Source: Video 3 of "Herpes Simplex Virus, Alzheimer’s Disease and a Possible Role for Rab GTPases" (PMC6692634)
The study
Besides reviewing the literature, the authors inject purified particles into the freshly dissected giant axon of the squid Loligo pealei and film them, to test the transport of membrane vesicles isolated from PC12 cells (a rat neural-type line) and compare it with that of virus.

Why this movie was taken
PC12 vesicles (sucrose gradient fraction 2, red) were co-injected with green fluorescent beads coupled to hCAPP, a peptide from the cytoplasmic domain of amyloid precursor protein (APP), plus free soluble hCAPP peptide (2.5 mg/ml). The video legend gives the red label as C99-mRFP; the general methods describe DiI, a membrane dye, so the label is uncertain. The large sphere at the left edge is the injection site. Imaging is on its anterograde side (towards the synapse). Single confocal view, red and green over a grey background; 40x water lens. The methods state 4 s intervals, in sessions of 100 frames. Scale bar 50 µm.

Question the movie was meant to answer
With free peptide present, do the red vesicles and the green peptide-coupled beads move in the axon, and if so, in which direction?

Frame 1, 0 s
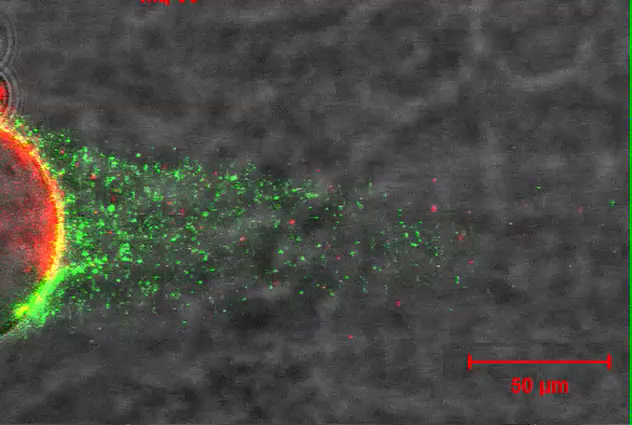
The axoplasm of a squid giant axon is the working system here: living cytoplasm packed with neurofilaments and long microtubules. In axons generally, microtubule plus ends point toward the synapse, so kinesins haul cargo anterograde and dynein hauls it back. Earlier squid axon work showed that beads carrying the APP cytoplasmic peptide recruit the axon's own motors and travel anterograde. Here excess free peptide should compete for that machinery, slowing the hCAPP beads. Whether it also stops PC12 vesicles tests whether those vesicles depend on the same receptor–motor link or carry other motor adaptors, possibly Rab-based.

Cargo has already entered the axoplasm. The hCAPP beads form a dense plume that thins and tapers toward the synapse, reaching about 140 µm from the injection sphere, while far fewer vesicles are scattered among them, a few at or beyond its leading edge. Injection flow, diffusion or transport before filming could each have produced this spread; one frame cannot separate them. The sphere is probably the oil droplet usually co-injected as a marker. Its rim holds both labels, so much material remains there, and the vesicle label inside suggests lipophilic dye or membrane partitioning into oil, which leaves less vesicle cargo free to meet motors.

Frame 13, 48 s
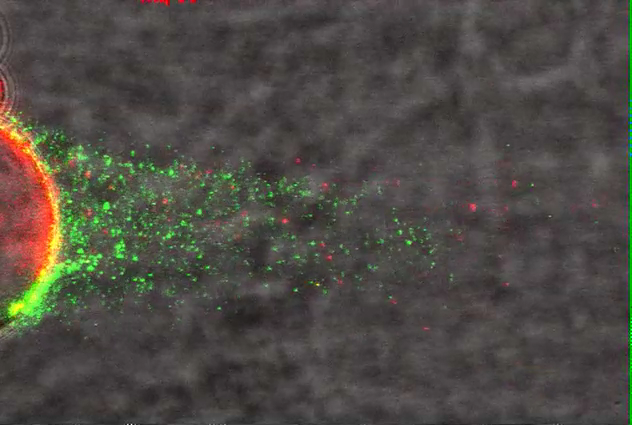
Some PC12 vesicles are being carried toward the synapse while the hCAPP beads stay put. Near the front of the plume, one vesicle advances about 28 µm in 48 s, averaging roughly 0.6 µm/s. Two more, along and below the lower plume edge, cover about 24-28 µm by 36 s, one briefly reaching 2 µm/s, and then rest. The brightest front vesicle lingers for about 16 s, then covers some 14 µm in the next half minute. A fainter one moves about 13 µm among the beads between 24 and 44 s. Other vesicles, such as one midway along the plume, stay in place.

These uneven, directed runs past still neighbours argue against flow or diffusion and suggest individual cargoes engaging microtubule motors, probably kinesin. The beads and injection sphere shift backward together by only about 2 µm, a drift rather than retrograde transport.

Stalled beads fit competition by free peptide for their motor link, but gel trapping could do the same, and no peptide-free comparison appears here. The running vesicles show that the axon's transport machinery still works, even among the beads, so they probably use other adaptors. If the label is DiI, dye transferred to native organelles is an alternative.

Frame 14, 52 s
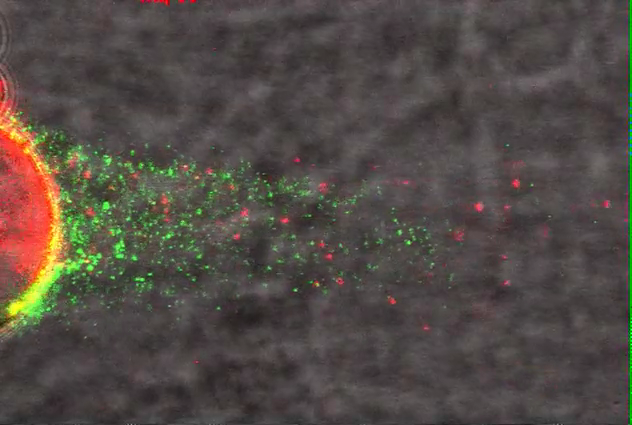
Motors keep carrying a few PC12 vesicles toward the synapse. The brightest front vesicle advances about 2-2.5 µm in 4 s, roughly 0.6 µm/s and slightly faster than its average of about 0.45 µm/s over the previous half minute. A vesicle farther ahead covers about 4 µm, roughly 1 µm/s, a speed compatible with kinesin-driven fast transport. A bright neighbour between them, which had just run about 28 µm, now barely moves, and vesicles within the plume hold their places, so cargoes a few micrometres apart still behave independently. Probably only some are engaged with motors at any moment, while the rest are paused, tethered or lack a productive motor link.

The hCAPP beads keep the same arrangement, with no detectable advance, so the contrast between cargoes persists, though 4 s is too short to exclude slow bead movement.

The vesicle label brightens within seconds in the oil sphere, on vesicles and even in axoplasm far from the injected cargo, far too fast for cargo delivery; a detection change is likely, so newly visible vesicles should not be counted as arrivals.

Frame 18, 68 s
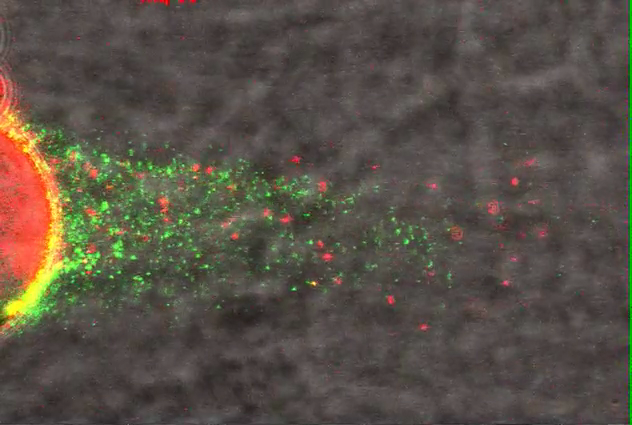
Vesicles inside the bead plume pause and restart their runs toward the synapse, so paused cargo keeps a usable motor link. One vesicle midway along the plume, which had run among the beads until about 44 s, rests until about 56 s, then advances roughly 8 µm by 68 s, while two vesicles within a few micrometres stay put. That start from rest favours intermittent motor engagement or release from a tether.

Ahead of it, a vesicle level with the plume tip covers about 10 µm in 16 s, and the farthest leaves the field after 60 s at up to 1 µm/s. The brightest front vesicle gains only about 5 µm, roughly 0.3 µm/s; its ring-like look probably reflects focus, not a structural change.

The hCAPP beads show no net advance even beside the vesicle that restarts. General gel stiffness or failed local microtubules therefore explain their stalling less well, though trapping of the beads themselves remains possible alongside peptide competition. No sustained retrograde vesicle run is evident.

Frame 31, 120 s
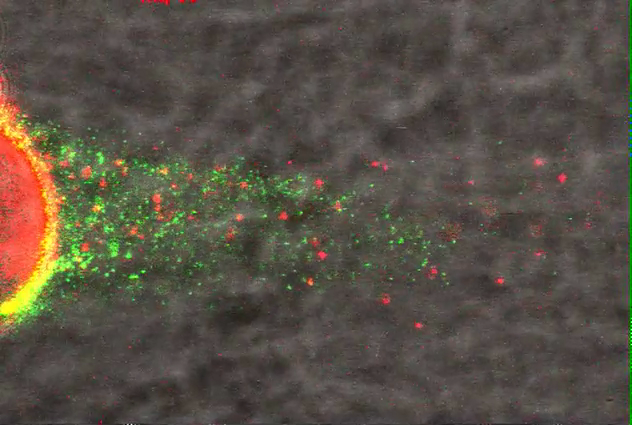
Motors of both polarities now appear active. In mid-plume, two vesicles that overlap at about 80 s separate: the fainter moves about 11 µm back toward the injection site by 100 s, near 0.5 µm/s, and halts, probably on dynein, while its brighter partner advances about 6 µm. Opposite paths from one place cannot come from flow or drift.

Elsewhere, probably on kinesin, stop-and-go transport toward the synapse dominates, with waiting time limiting net progress. A bright leading vesicle advances slowly until about 84 s, pauses to about 96 s, runs at roughly 1 µm/s until about 112 s, then stalls again. A nearby vesicle does the reverse, moving only until about 84 s, while another rests until about 96 s before advancing some 10 µm. Along the upper plume edge, a vesicle covers about 8 µm per 8 s as it passes the beads. These staggered starts favour local motor engagement or release from tethers. The ring-like front vesicles fade almost in place, supporting defocus rather than departure.

The hCAPP beads keep their pattern, slipping back only about 2 µm with the sphere and resting vesicles, so this is specimen drift. Two minutes without net bead transport remains consistent with peptide competition, though still not proof.

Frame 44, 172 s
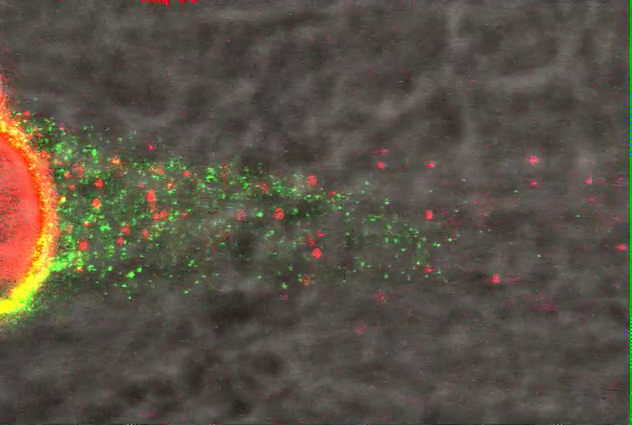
Single vesicles can reverse: the one below and ahead of the plume that ran about 28 µm toward the synapse at 0-36 s and then rested for some 90 s now moves back about 18-20 µm, slowly until about 136 s and then in uneven steps, probably powered by dynein. Resting vesicles, beads and sphere drift back only about 2 µm. One cargo travelling both ways suggests that it can engage both motor types, as reconstituted vesicles carrying dynein and kinesin do (PMC10662051), rather than belonging to a purely retrograde class.

Anterograde runs still dominate. Along the lower plume margin, a vesicle covers roughly 60 µm between 128 and 172 s, stopping for about 4 s beside a bead cluster and reaching about 2 µm/s near the end. The vesicle that restarted in mid-plume at 56 s passes another 30 µm among beads and stalls beyond 164 s, some 70 µm from where it restarted. A vesicle near the field edge rests until about 128 s, then advances almost 30 µm.

Dye-labelled native organelles could contribute to this traffic. The hCAPP beads make no net advance even beside long vesicle runs, so free peptide leaves vesicle transport working; bead trapping remains possible.

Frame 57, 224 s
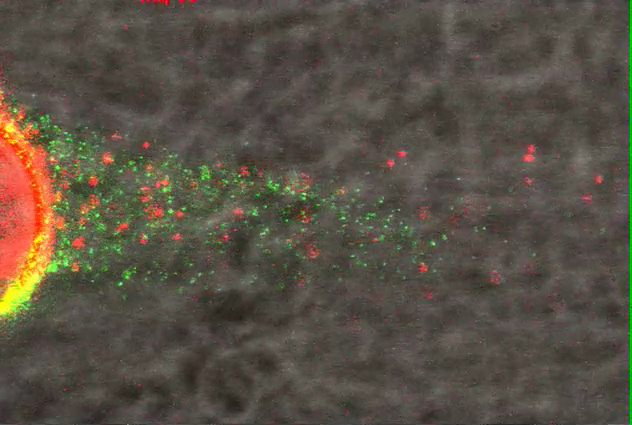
Kinesin-type motors probably keep driving anterograde runs, with speed changing even within one trip. The longest continues below the plume: probably the same vesicle that ran along the lower margin gains another 50 µm or so, slowing near 180-192 s, moving again from about 192 s, pausing at 208-212 s and resting by 224 s. It appears to pass a resting vesicle on the way, where its identity is less sure.

Ahead of the plume, one vesicle starts slowly, covers about 8-9 µm from 188 to 200 s, pauses until about 208 s, then accelerates to roughly 1.5 µm/s and draws level with a vesicle that has rested throughout. Its total gain is about 35 µm. Changing motor number, obstacles or a switch of microtubule could each produce this pattern. Two neighbours behind it wait until about 200 s, then advance roughly 8 and 4 µm, so they start close together but do not move as a unit.

Near the sphere, a vesicle among the beads starts at about 200 s and gains about 9 µm, passing a resting neighbour. Transport therefore works where beads are dense, yet the hCAPP beads still show only the shared backward drift. No new sustained retrograde run is clear, so retrograde transport remains the minority.

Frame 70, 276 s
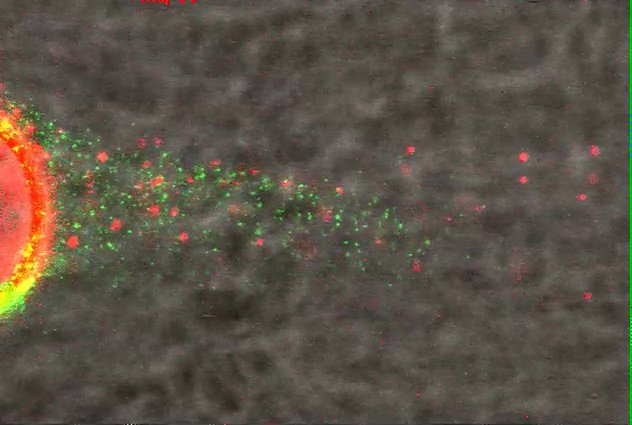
Kinesin-type motors probably still power intermittent, independent vesicle runs toward the synapse. Below and beyond the plume, a vesicle rests until about 240 s and then travels roughly 55 µm by 276 s, averaging about 1.5 µm/s and nearing 2 µm/s at the end. It is probably the one that set out along the lower plume margin at 128 s, now some 170 µm farther on, so long rests can separate runs of one cargo. The vesicle that had drawn level with a resting one creeps on, speeds up after about 248 s to nearly 0.8 µm/s, and finishes about 25 µm ahead of it. Two vesicles beyond the mid-plume take turns: one gains about 5 µm by 232 s and stalls, the other only creeps at first and makes most of its advance, about 4 µm, after 248 s. Such alternation suggests local engagement or release.

The hCAPP beads still only drift back about 2 µm with sphere and resting vesicles. The plume looks sparser along its lower edge, but no beads appear ahead, so focus change or bleaching explains this better than transport. No sustained retrograde run is clear.

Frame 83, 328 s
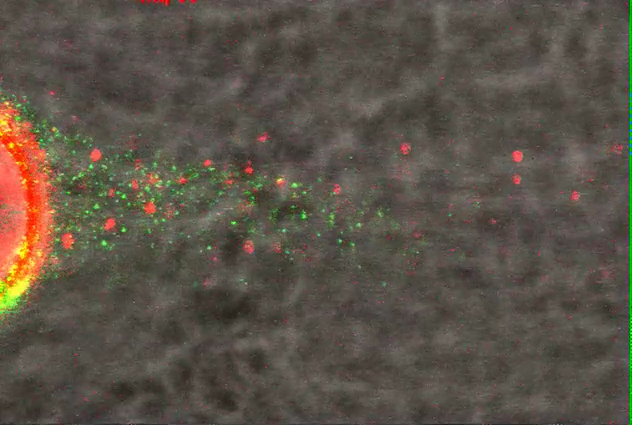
Motors, probably kinesins, still carry individual PC12 vesicles past stationary hCAPP beads, and two long runs now start and end within the plume region. Along its upper edge, a vesicle advances about 40 µm, slowly at first, peaking near 1.4 µm/s around 304-312 s and almost stopping by 328 s, while a faint neighbour stays behind. Along the lower edge, another gains about 25 µm, fastest around 284-292 s, then stalls after 320 s. It halts behind a vesicle that advanced about 7 µm by 292 s and then rested. Both may have met a local obstacle or microtubule end, though separate motor detachment would look the same.

Near the field edge, one vesicle gains about 5 µm, pauses from 292 to 312 s, then repeats that step; another leaves at about 1 µm/s.

The hCAPP beads show only the shared 2 µm backward drift. The plume tip dims without beads appearing farther ahead, again favouring defocus or bleaching. No sustained retrograde run is clear.

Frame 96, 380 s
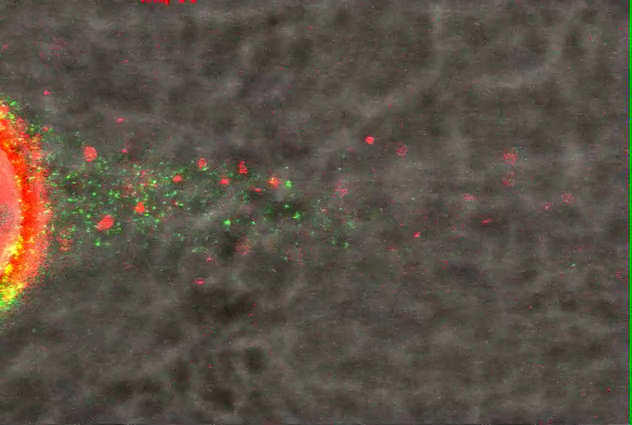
Motors, probably kinesins, restart a vesicle along the upper plume edge, probably the one that had nearly stopped by 328 s. It runs at about 1.3 µm/s until about 352 s, pauses until about 364 s, gains another 9-10 µm by 372 s and stalls again, finishing roughly 40 µm farther toward the synapse. Its resumption argues against a permanent trap or a final microtubule end, favouring re-engagement, escape from an obstacle or transfer between tracks.

Closer to the sphere, a faint vesicle likely gains 15-20 µm in similar uneven steps, although it is hard to follow around 352 s. Most other vesicles rest, so only a few engage motors productively at once.

The hCAPP beads again show only the shared 2 µm backward drift. Front vesicles turn ring-like and dim in place while distal beads fade, which fits defocus or bleaching. Small spots that appear ahead cannot be traced as arrivals, and no sustained retrograde run is clear.

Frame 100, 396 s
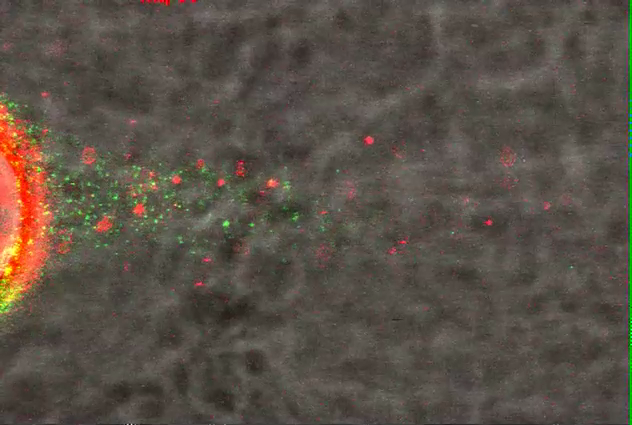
Opposing motors still act on separate vesicles as this 100-frame session ends. Just outside the upper plume edge, a small vesicle advances about 4-5 µm toward the synapse, half of it in the first 4 s (about 0.6 µm/s) before slowing to a creep, probably on kinesin. Ahead of the plume, another that had edged about 2 µm forward around 370 s moves back about 5 µm, mostly between 384 and 392 s, and slows near a resting vesicle. It far outpaces the shared drift, so dynein probably drives it. Its run is short, but this second reversal supports the idea that one cargo can engage either motor, with retrograde transport the minority activity.

Most other vesicles rest, and the hCAPP beads show no net advance. Over the session, vesicles therefore travelled mainly anterograde while beads stayed put. This fits vesicles using motor links that free peptide does not block, but without a peptide-free control, bead trapping remains possible, and the uncertain label leaves native organelles open.

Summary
Squid axoplasm is a working transport medium in which motors carry individual cargoes along microtubules. At 0 s, hCAPP beads already formed a plume reaching about 140 µm from the injection sphere, with vesicles scattered among and just ahead of them. From 0 to 48 s, some vesicles advanced toward the synapse at about 0.5-0.6 µm/s, beside resting neighbours and also among the beads. Through 396 s, vesicles alternated between waits and runs, typically near 1 µm/s and occasionally about 2 µm/s (128-172 and 240-276 s). Joined over several runs, trips were long: about 70 µm for one mid-plume vesicle (56-164 s) and probably 170 µm for one below the plume (128-276 s). The direction and speed suggest kinesin, though no motor was identified. Retrograde runs of about 11 µm (80-100 s), 18-20 µm (from 128 s) and 5 µm (380-396 s) suggest that dynein also works. The beads slipped back with resting vesicles and sphere, roughly 15 µm in total, which is specimen drift. The plume's later thinning probably reflects defocus or bleaching, since no beads were traced forward.

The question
Vesicles move, mainly anterograde and rarely retrograde, whereas hCAPP beads show no net transport in either direction. The movie answers partly: direction is clear, but cause is not. Anterograde vesicle movement is best shown from 0-48, 56-68, 128-172, 188-224, 240-276 and 284-352 s; retrograde runs at 80-100 and 128-172 s. Comparing 0, 172 and 328 s shows bead stasis apart from drift, although fading limits later tracking. Free peptide therefore does not abolish vesicle transport, and stationary beads fit competition for their motor link, since such beads can travel anterograde in squid axon (PMC3069030). In the companion retrograde-side recording, however, deactivated beads also only drift, so stillness alone does not show competition. Without active beads in a peptide-free axon, trapping remains possible, and the uncertain label means some moving spots could be native organelles.

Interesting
1. Vesicles restart after long pauses, as at 56, 240 and around 328-372 s. Motor engagement may be intermittent, or obstacles and tethers may release cargo. I am confident of the pauses, not their cause. Faster imaging with labelled microtubules, plus motor inhibition, could separate these.

2. Several long runs follow the plume's edges (around 120, 172, 328 and 380 s). Beads or concentrated peptide may hinder transport in the core, or edge vesicles may simply be easier to follow. My confidence is low, because runs also occur among beads. Track all vesicles in three dimensions, with different bead loads and inert beads.

3. One vesicle ran 28 µm toward the synapse (0-36 s), rested about 90 s, then moved back 18-20 µm; another reversed on a smaller scale near 376 s. Single cargoes may carry both kinesin and dynein, which can reverse vesicles without other regulators in vitro (PMC10662051), or may switch adaptors while paused. I am confident of the first reversal, less of its cause. Inhibit each motor in turn, and compare a protein tag with DiI, including dye-only injections, to learn whether reversing cargoes are PC12 vesicles.

